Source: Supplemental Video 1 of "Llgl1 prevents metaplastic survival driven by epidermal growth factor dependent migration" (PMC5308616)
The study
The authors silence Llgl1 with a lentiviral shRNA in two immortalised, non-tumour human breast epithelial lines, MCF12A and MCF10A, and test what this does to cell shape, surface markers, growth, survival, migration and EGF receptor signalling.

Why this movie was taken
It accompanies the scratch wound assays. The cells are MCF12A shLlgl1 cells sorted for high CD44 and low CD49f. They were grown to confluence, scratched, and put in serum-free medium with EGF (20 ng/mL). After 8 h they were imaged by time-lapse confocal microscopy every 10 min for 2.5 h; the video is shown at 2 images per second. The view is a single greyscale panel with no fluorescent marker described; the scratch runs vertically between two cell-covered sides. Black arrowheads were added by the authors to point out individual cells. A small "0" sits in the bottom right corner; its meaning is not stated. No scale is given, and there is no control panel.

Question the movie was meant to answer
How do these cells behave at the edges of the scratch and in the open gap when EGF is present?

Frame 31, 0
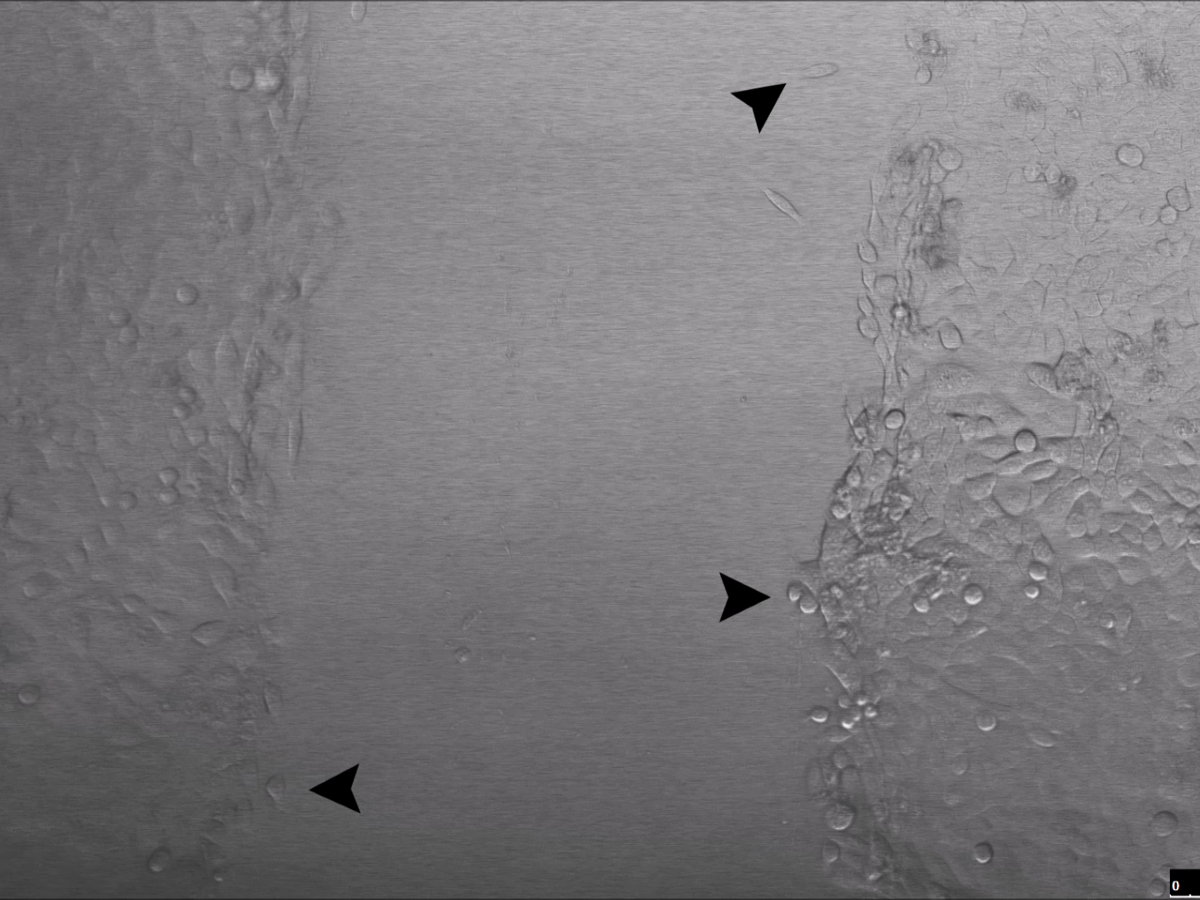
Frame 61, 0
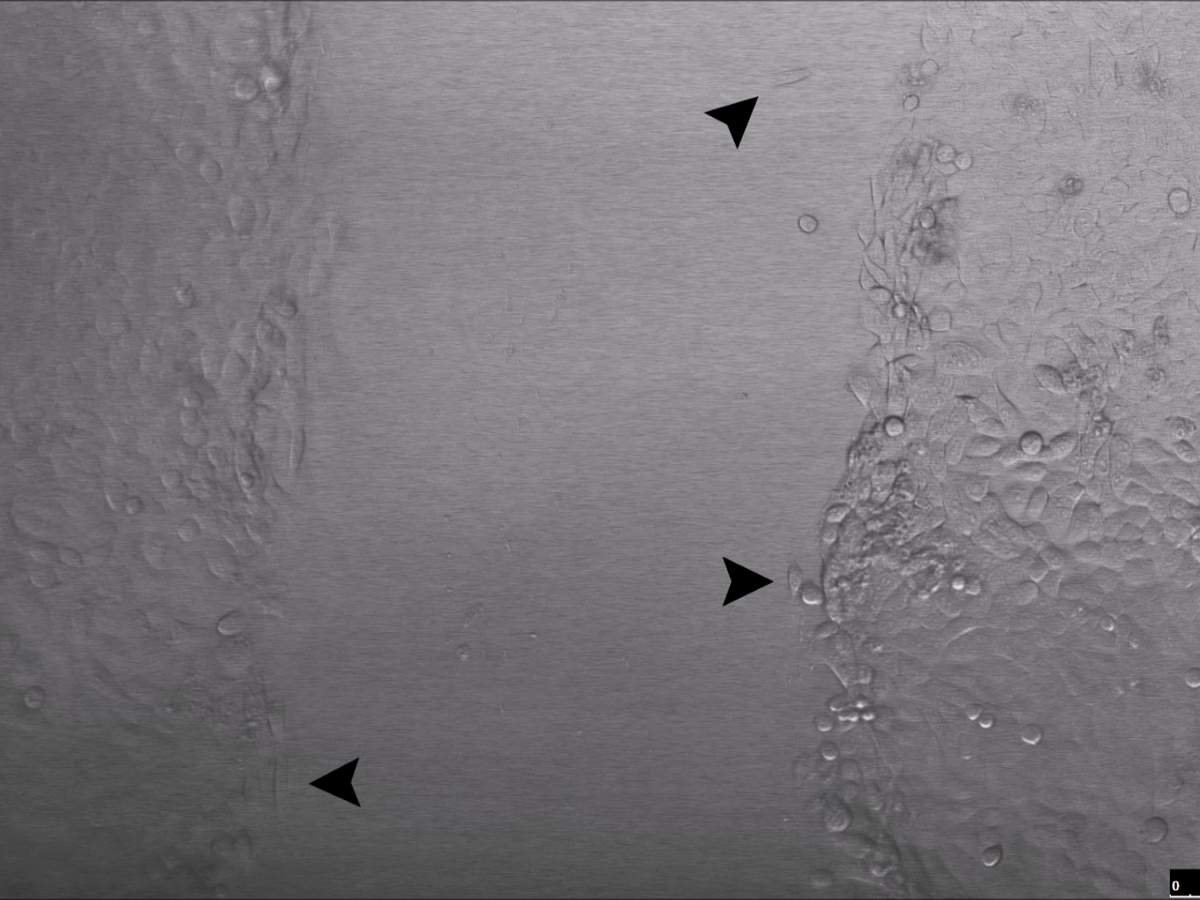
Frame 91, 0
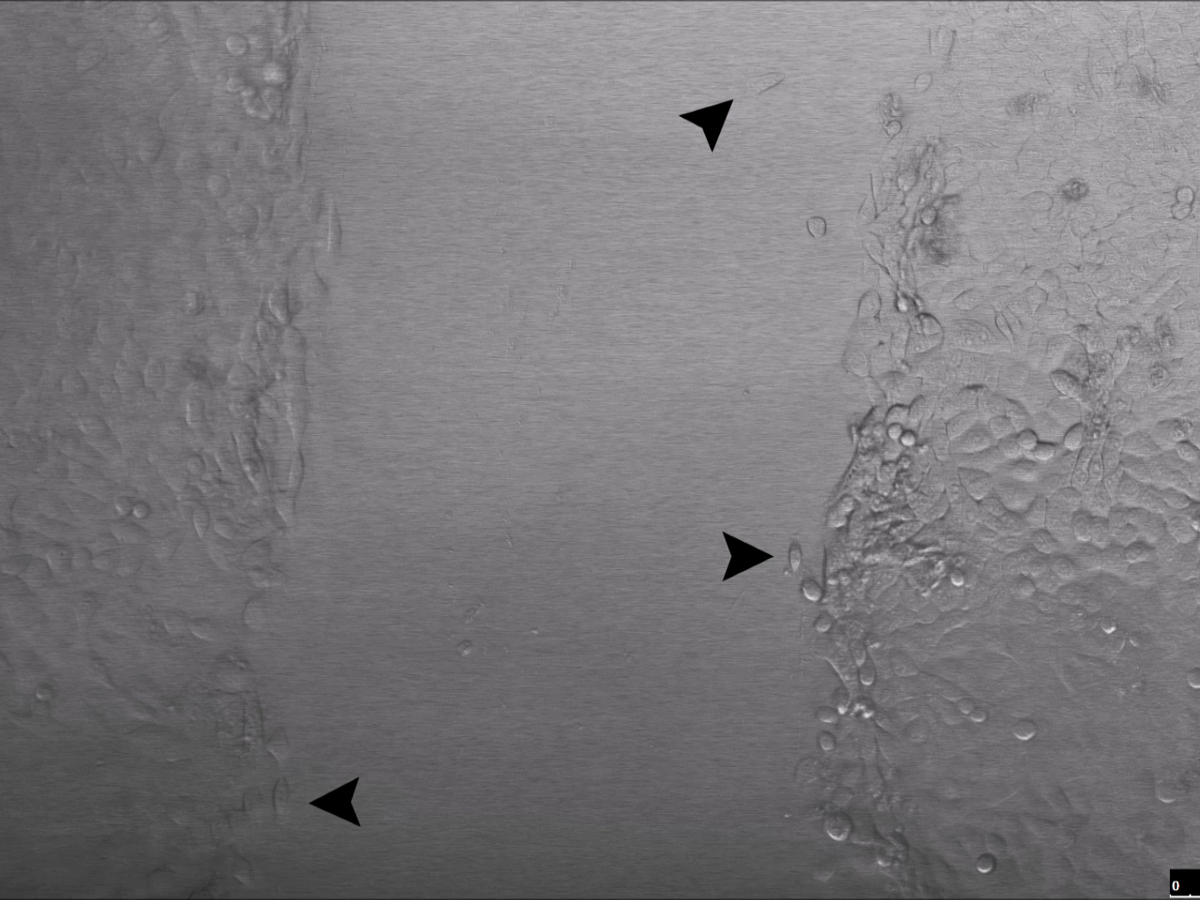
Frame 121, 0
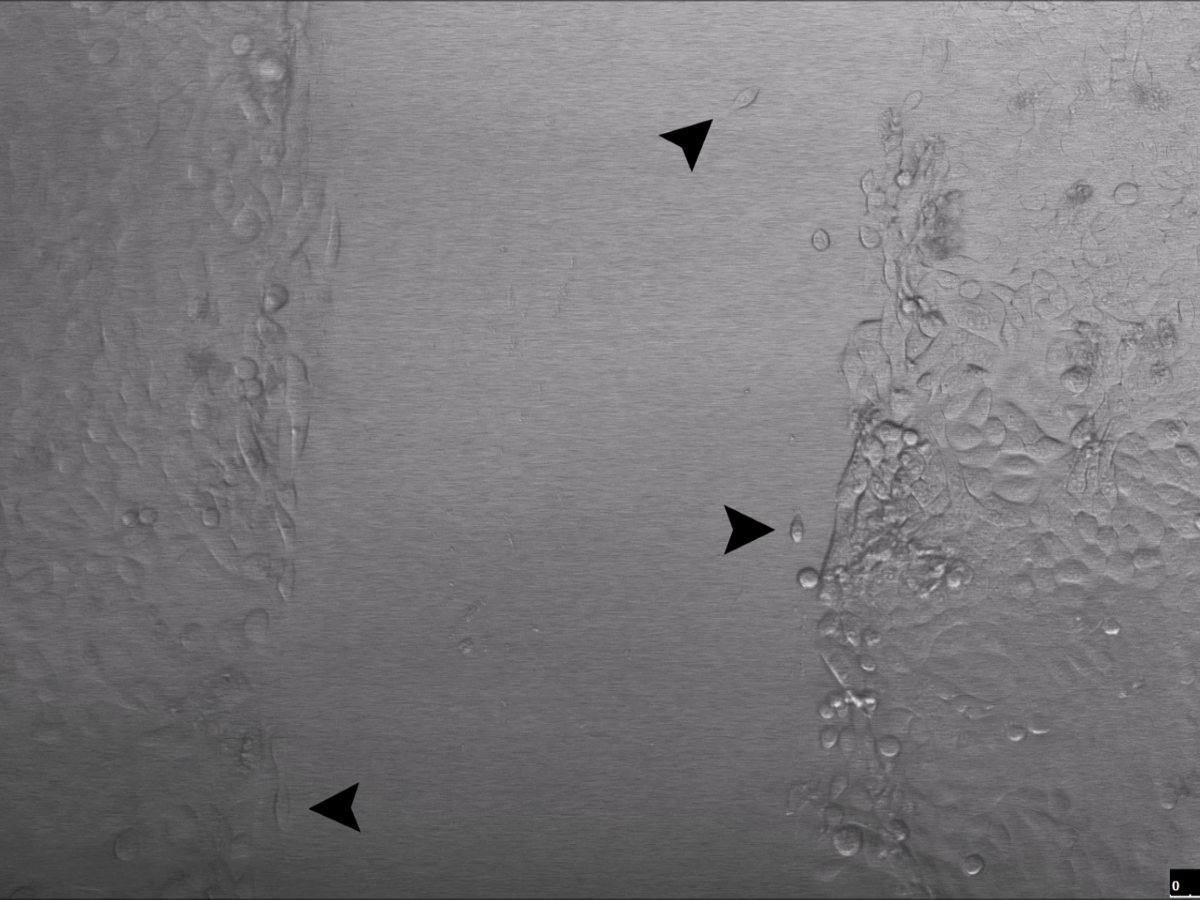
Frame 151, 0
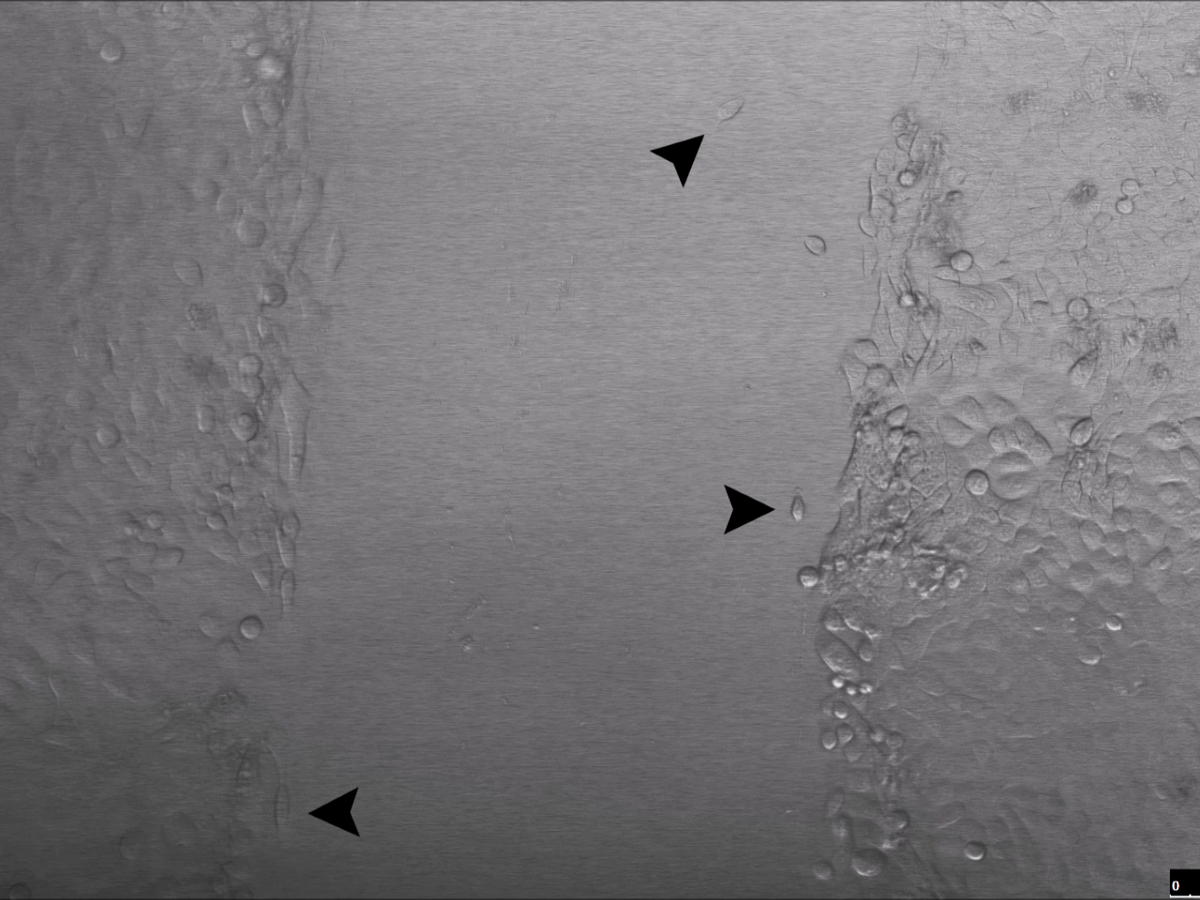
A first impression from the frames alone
An isolated cell rounds fully without dividing, then re-elongates along its original axis. Seen: the cell is a spindle oblique to the scratch. It shortens and becomes a smooth sphere nearer its margin, then passes through D-shaped and oval forms. It re-extends as a lemon and a spindle at nearly the same oblique angle as before, then becomes an oval again. No second cell appears. Established: cells that round up can keep retraction fibres and adhesion remnants that guide re-spreading. Inference: adhesive traces or an internal polarity axis preserve direction through the sphere stage. Alternatives are a local substrate scratch, mitosis with failed cytokinesis (leaving a binucleate cell), or switching between mesenchymal and amoeboid states. The marked cells end parallel to the scratch while this one stays oblique, so a single global alignment cue does not explain it.

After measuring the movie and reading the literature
Lone cell rounds, moves aside, and elongates again
One isolated breast epithelial cell in a scratch wound balls up without visibly dividing and later stretches out at nearly its old angle, but about one cell-width to the side and after briefly pointing another way, so this single case looks like an ordinary stop-and-restart of movement and does not show memory of direction.

The evidence is one cell and one event. Memory of direction would need many cells, DNA and adhesion markers and a Llgl1-expressing control; none exists here. The two tests that could be run both went against memory.

The shape cycle itself is real. The movie holds 15 distinct images. For three the cell is a steady oblique spindle, axis 37-38°, aspect ratio 2.3-2.8. It shortens to a near-circle, stays compact for seven images, then re-forms a shorter spindle at 42-45° (aspect ratio up to 1.56) and ends oval. No second cell appears. Three round cells in the neighbouring sheet do become pairs, so an ordinary division would have been noticed; failed cytokinesis is not formally excluded.

First test: is the new spindle on the old footprint? The stage drifts, so I corrected with a debris particle and checked with a second landmark close to the cell, which agreed within 7 px. On the substrate the cell slid down-right along its axis while rounding, travelled down about one diameter while compact, then elongated and moved up-left. The new spindle lies 18-27 px to the side. It overlaps the old footprint in 0 of 3 spindle images, even with the footprint widened by 10 px or lengthened by 30 px at both ends. Re-spreading on remnants of the first footprint is therefore unlikely, although unseen, wider fibres remain possible.

Second test: was the axis held? In f106-f121 the cell was an upright oval at 77-85°. This is weak evidence against, because the oval is only 15-18% longer than wide.

Speaking for memory: the angle returned within 4-8°, and movement resumed roughly along the old axis. A random axis would do as well about 4-9% of the time (inference), and the cell was picked because it matched. I had used the marked cell above as a counterexample, but on measuring, it never became compact, so I withdraw it. A groove beside the cell was not found, but a fainter one, or one beneath it, would be missed.

The simplest account is a non-mitotic depolarise-and-repolarise episode. The nearest known work shows breast cancer cells on lanes rounding, pausing and reversing over about 100 min; EGF-treated breast cells also pass between circular and spindle states. The trigger, and any role of EGF or Llgl1, is untested. The source paper reports poor directionality and shows round and spindle cells in the gap without comment; its other wound data are stills and graphs. What is left as new is one example in one more cell type.

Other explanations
1. Internal axis memory, independent of substrate (about 10%). For: 4-8° return, movement resumed near the old axis. Against: 77-85° oval and downward movement in between; partial elongation; 1 cell.
2. Adhesion remnants or retraction fibres of the original footprint (about 4%). For: known in mitosis (PMC7614879); thin tail at the lower tip in f31. Against: no overlap in 3 of 3 spindle images with two landmarks, even with 10 px widening or 30 px lengthening. Fibres fanning wider, or below contrast, are not excluded. The adhesions the cell made while compact at the new place are a separate possibility and are untested.
3. Substrate groove (about 6%). Against: line score at 42° is 0.92 of baseline in the gap beside the cell; an injected 42° line of 2 grey levels scores 1.67, and a visible wound mark 1.57 near 96°. A 1-grey-level line scores only 1.15 and would be missed, and the patch tested is not under the cell. Fig 5D also shows other gap cells lying obliquely (by eye), so a shared bias is not excluded.
4. Mitosis with failed cytokinesis (about 4%). Against: the cell travels and changes outline while compact; no convincing plate or furrow. Three round cells elsewhere became adjoining pairs within one or two images (upper right f1 to f16, f31 to f61, f136 to f151), so ordinary division would have been noticed. Not excluded: no DNA marker; faint internal lines in f106-f121 are uninterpretable.
5. Mesenchymal-amoeboid switch: overlaps with the main explanation; no blebs resolved; not testable.
6. Drift or DIC shading artefact: rejected for the shape cycle.

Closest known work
Nearest: PMC7153896 (opened). MDA-MB-231 breast cells on microlanes shorten to an almost round form, pause, then repolarise the opposite way; mean reversal about 100 min, imaged every 10 min. Same: shape cycle, reversal, time scale. Differs: lanes fix the axis. Left as new: only that one Llgl1-depleted MCF12A cell did it in an open wound and ended at a similar angle.
PMC6678216 (opened): EGF-treated MDA-MB-468 cells pass among cobble, circular and spindle states; population fits over hours to days, no axis.
PMC10165398 (opened): interphase HeLa cells round after enzymatic de-adhesion; their adhesions slip, unlike in mitosis. No axis recovery measured in the passages read.
PMC7614879 (opened): in MCF10A division, retraction fibres are a memory of shape, impaired by Ras. Dividing cells.
PMC8257581 (opened): cells are drawn back to their own footprints; here the second spindle misses the first footprint.
PMC3479147 (opened): Hugl1 loss elongates MCF10A cells; no rounding cycle in the passages read.
PMC3522601 (not opened): abstract only; Schwann cells interconvert between motile phenotypes.

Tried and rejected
First threshold segmentation broke on faint DIC tips; replaced by destriped hull moments. Hulls still miss the faintest tips, so spindle AR is a lower bound; the lengthened-footprint test covers this. Whole-sheet phase correlation mixed drift with sheet movement. The second debris template matched poorly (0.45-0.64) and spoilt the corrected track; discarded. FFT orientation power was dominated by scan lines; replaced by a projection score with controls. The upper arrowheaded cell as a case of axis change through compaction: measured and withdrawn (AR at least 1.6). A check stopped on an error after its pictures.

